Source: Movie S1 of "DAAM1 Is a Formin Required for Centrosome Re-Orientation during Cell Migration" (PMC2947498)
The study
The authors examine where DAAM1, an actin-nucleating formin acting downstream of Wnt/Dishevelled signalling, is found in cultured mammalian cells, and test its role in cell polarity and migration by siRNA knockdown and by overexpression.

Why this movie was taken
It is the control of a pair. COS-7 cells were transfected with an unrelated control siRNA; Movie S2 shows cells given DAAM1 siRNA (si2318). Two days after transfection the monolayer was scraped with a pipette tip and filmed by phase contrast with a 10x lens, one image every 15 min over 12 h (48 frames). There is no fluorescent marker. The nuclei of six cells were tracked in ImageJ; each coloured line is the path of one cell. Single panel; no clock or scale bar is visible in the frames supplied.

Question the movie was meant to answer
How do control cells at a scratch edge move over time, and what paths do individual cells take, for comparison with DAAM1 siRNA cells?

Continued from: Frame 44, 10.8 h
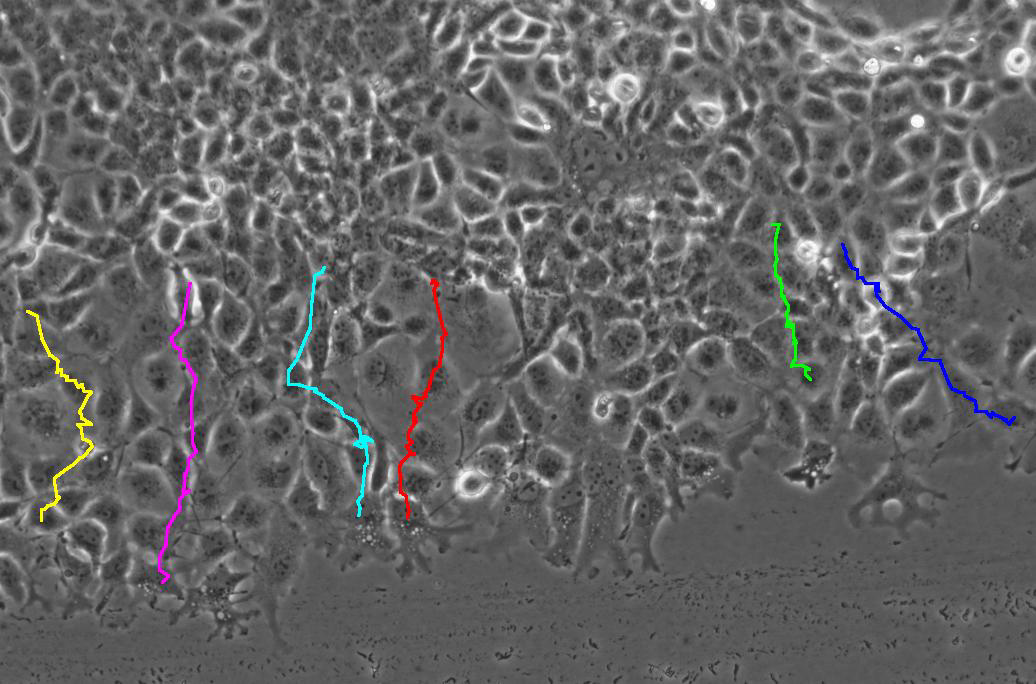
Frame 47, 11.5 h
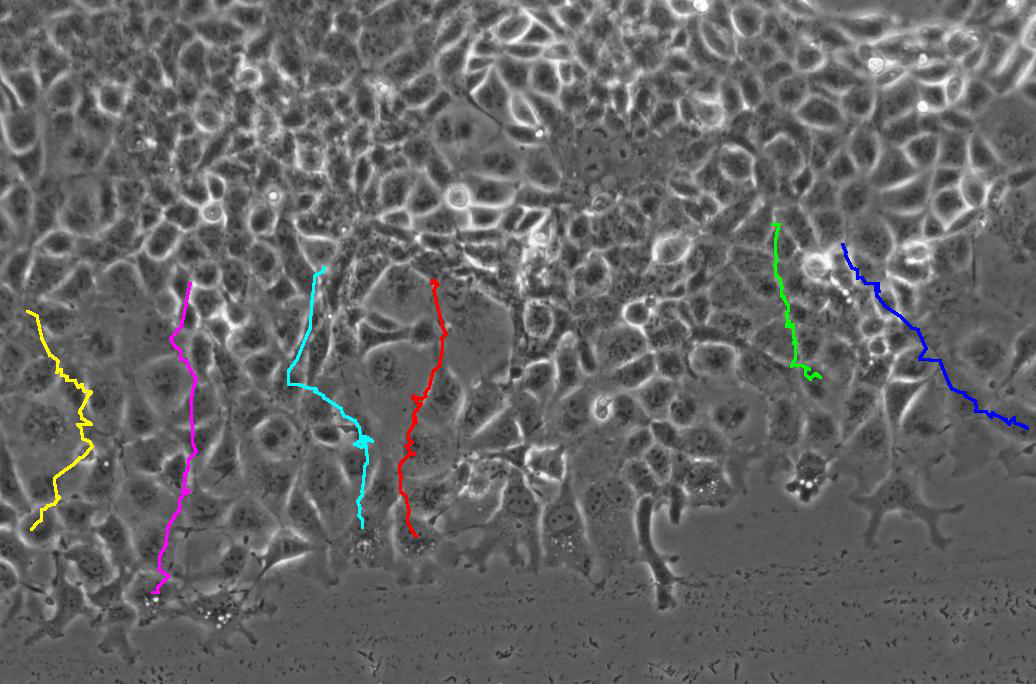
The leaders still crawl outward, but beside them fronts are losing their broad shape to tension and patchy anchorage. The former tight-cluster cell now edges ahead of the crescent-shaped crawler, though both keep moving. The foremost nucleus resumes outward steps until 11.2 h, then shifts sideways, as new spiky processes reach ahead; a long process nearby thins and withdraws by 11.5 h, leaving an angular cell.

Between leaders, the cell that had planted the forked foot loses its broad flanks and narrows by 11.2 h into a dark, curved column, yet its tip pushes farther out and carries a small foot by 11.5 h. Lateral adhesions probably released while the front held. In the bay, the angular lamella draws into a star with longer arms, as contraction between surviving anchors would predict, and the compact neighbour stays ragged. The formerly stalled nucleus turns along the margin again, and the faster cell also moves mainly along it.

The round cell behind the pair becomes bright and lobed at 11.0 h, shows as two rounded bodies at 11.2 h, then settles into low, lacy outlines. This argues against simple detachment; division with respreading, or blebbing followed by collapse or respreading, would fit.

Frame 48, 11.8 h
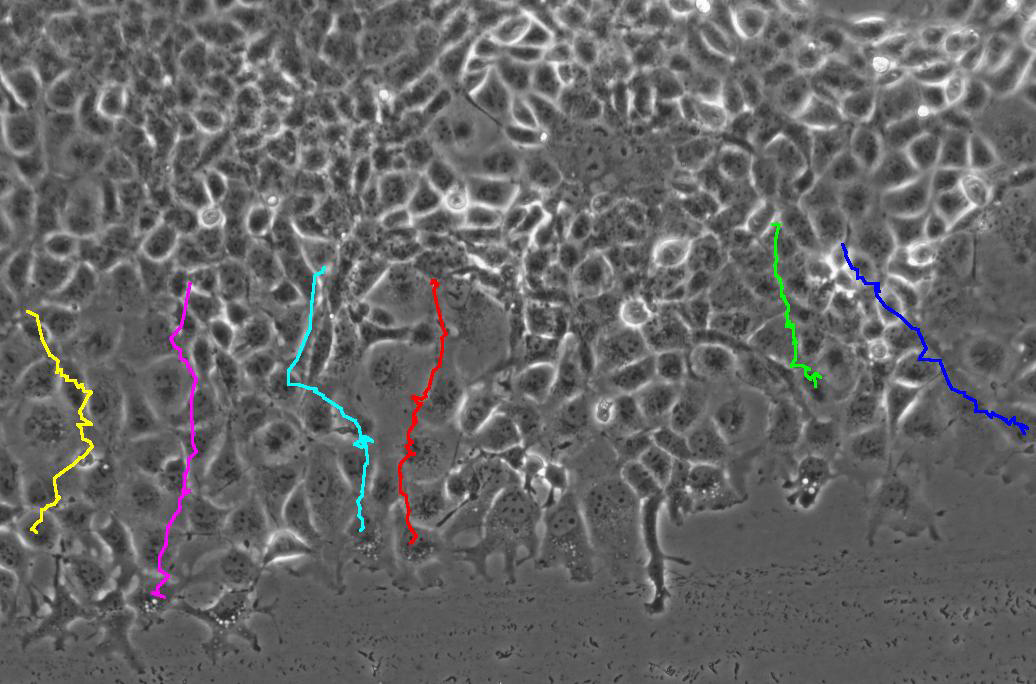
The leaders are still edging outward, but this last interval adds little net travel. The crescent-shaped crawler and former tight-cluster cell each make a small outward step, the foremost nucleus mostly sidesteps behind its spiky front, and the formerly stalled nucleus turns outward again.

Anchorage keeps changing: the bay's star-shaped cell loses most of its long arms, probably as their adhesions release, while the dark column straightens and lengthens a thin side branch near its tip. Behind the margin, one cell becomes fully round, consistent with mitotic entry. Near the flatter end, the bead-shedding sphere, round since about 8 h, finally gives way to bright clefts and fragments; so long a rounding without daughters favours death over division.

Over the whole movie, all six tracked cells end well outward, farthest at the denser end, despite pauses and turns, and the one nearest the flatter end travels about as far sideways as outward. That is the baseline for the knockdown; alone, it cannot reveal DAAM1's contribution.

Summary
Scraping gave the COS-7 sheet a free edge, and its cells answered by spreading, gripping and crawling into the gap. By 0.7 h the bunched margin had mostly flattened and fan-shaped lamellipodia, probably driven by branched actin, had emerged cell by cell. Nuclei followed on separate schedules, and one cell in a tight cluster broke free only after about 1.2 h. By 3.8 h followers filled spaces between pioneers. From 5 to 8 h most tracked cells slowed, while fronts collapsed and re-formed, probably as adhesions failed and were replaced; the margin as a whole slowed by only about a quarter. Two neighbouring leaders stalled, then resumed together from about 8.5 h and kept going to the end. Late fronts were increasingly spiky, star-shaped or drawn into columns, suggesting contraction between patchy anchors. Behind them the sheet stayed largely connected and its cells flattened; some rounded, respread or probably died, and one large, flat cell clearly divided between 9.0 and 10.0 h. By 11.8 h the margin had advanced unevenly and bare substrate remained ahead.

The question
Control cells move persistently outward, with pauses, turns and brief reversals. All six tracked nuclei finish well into the gap. The four at the denser end gain most outward ground, with little net sideways shift despite bends; of the two near the flatter end, one goes mainly outward and the other about equally sideways. Five of the six gain more outward ground from 0 to 3.8 h than from 3.8 to 7.2 h or from 7.2 to 10 h; on average this first third of the movie supplies about 43% of the final outward distance. The movie clearly answers what these six paths look like (compare 0.0, 3.8, 7.2 and 11.8 h). It answers the comparison only partly: six chosen cells and no scale bar. In Movie S2, the six tracked DAAM1 siRNA cells reach on average only about two-thirds as far outward, and one turns back; this fits a role for DAAM1 but rests on one pair of movies.

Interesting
First, the crescent-shaped crawler and its neighbour converge, stall and then run side by side from about 8.5 h. This could reflect mechanical coupling, or shared release from crowding. The pattern is clear, the cause uncertain. Traction and junction-tension imaging, or laser cutting of their contact, could separate these.

Second, several leaders carry clusters of bright granules: the foremost cell has some within the first hour, the paired leaders show them by 5.2 h, and they become prominent by 9 to 10 h. They could be macropinosomes, lipid droplets or stress vacuoles. I am fairly sure of the granules, but not of their identity. Fluid-phase dextran, lipid dye and lysosomal dye would distinguish these.

Third, the cell dividing behind the foremost leader stays flat throughout, and may split into three rather than two. Large, flat cells could be polyploid, and in other cells tetraploidy with impaired p53 raises multipolar mitosis (PMC3208627). The division is clear, the number of daughters uncertain. Labelled chromosomes and centrosomes would show the spindle poles and how much division adds to the advance.

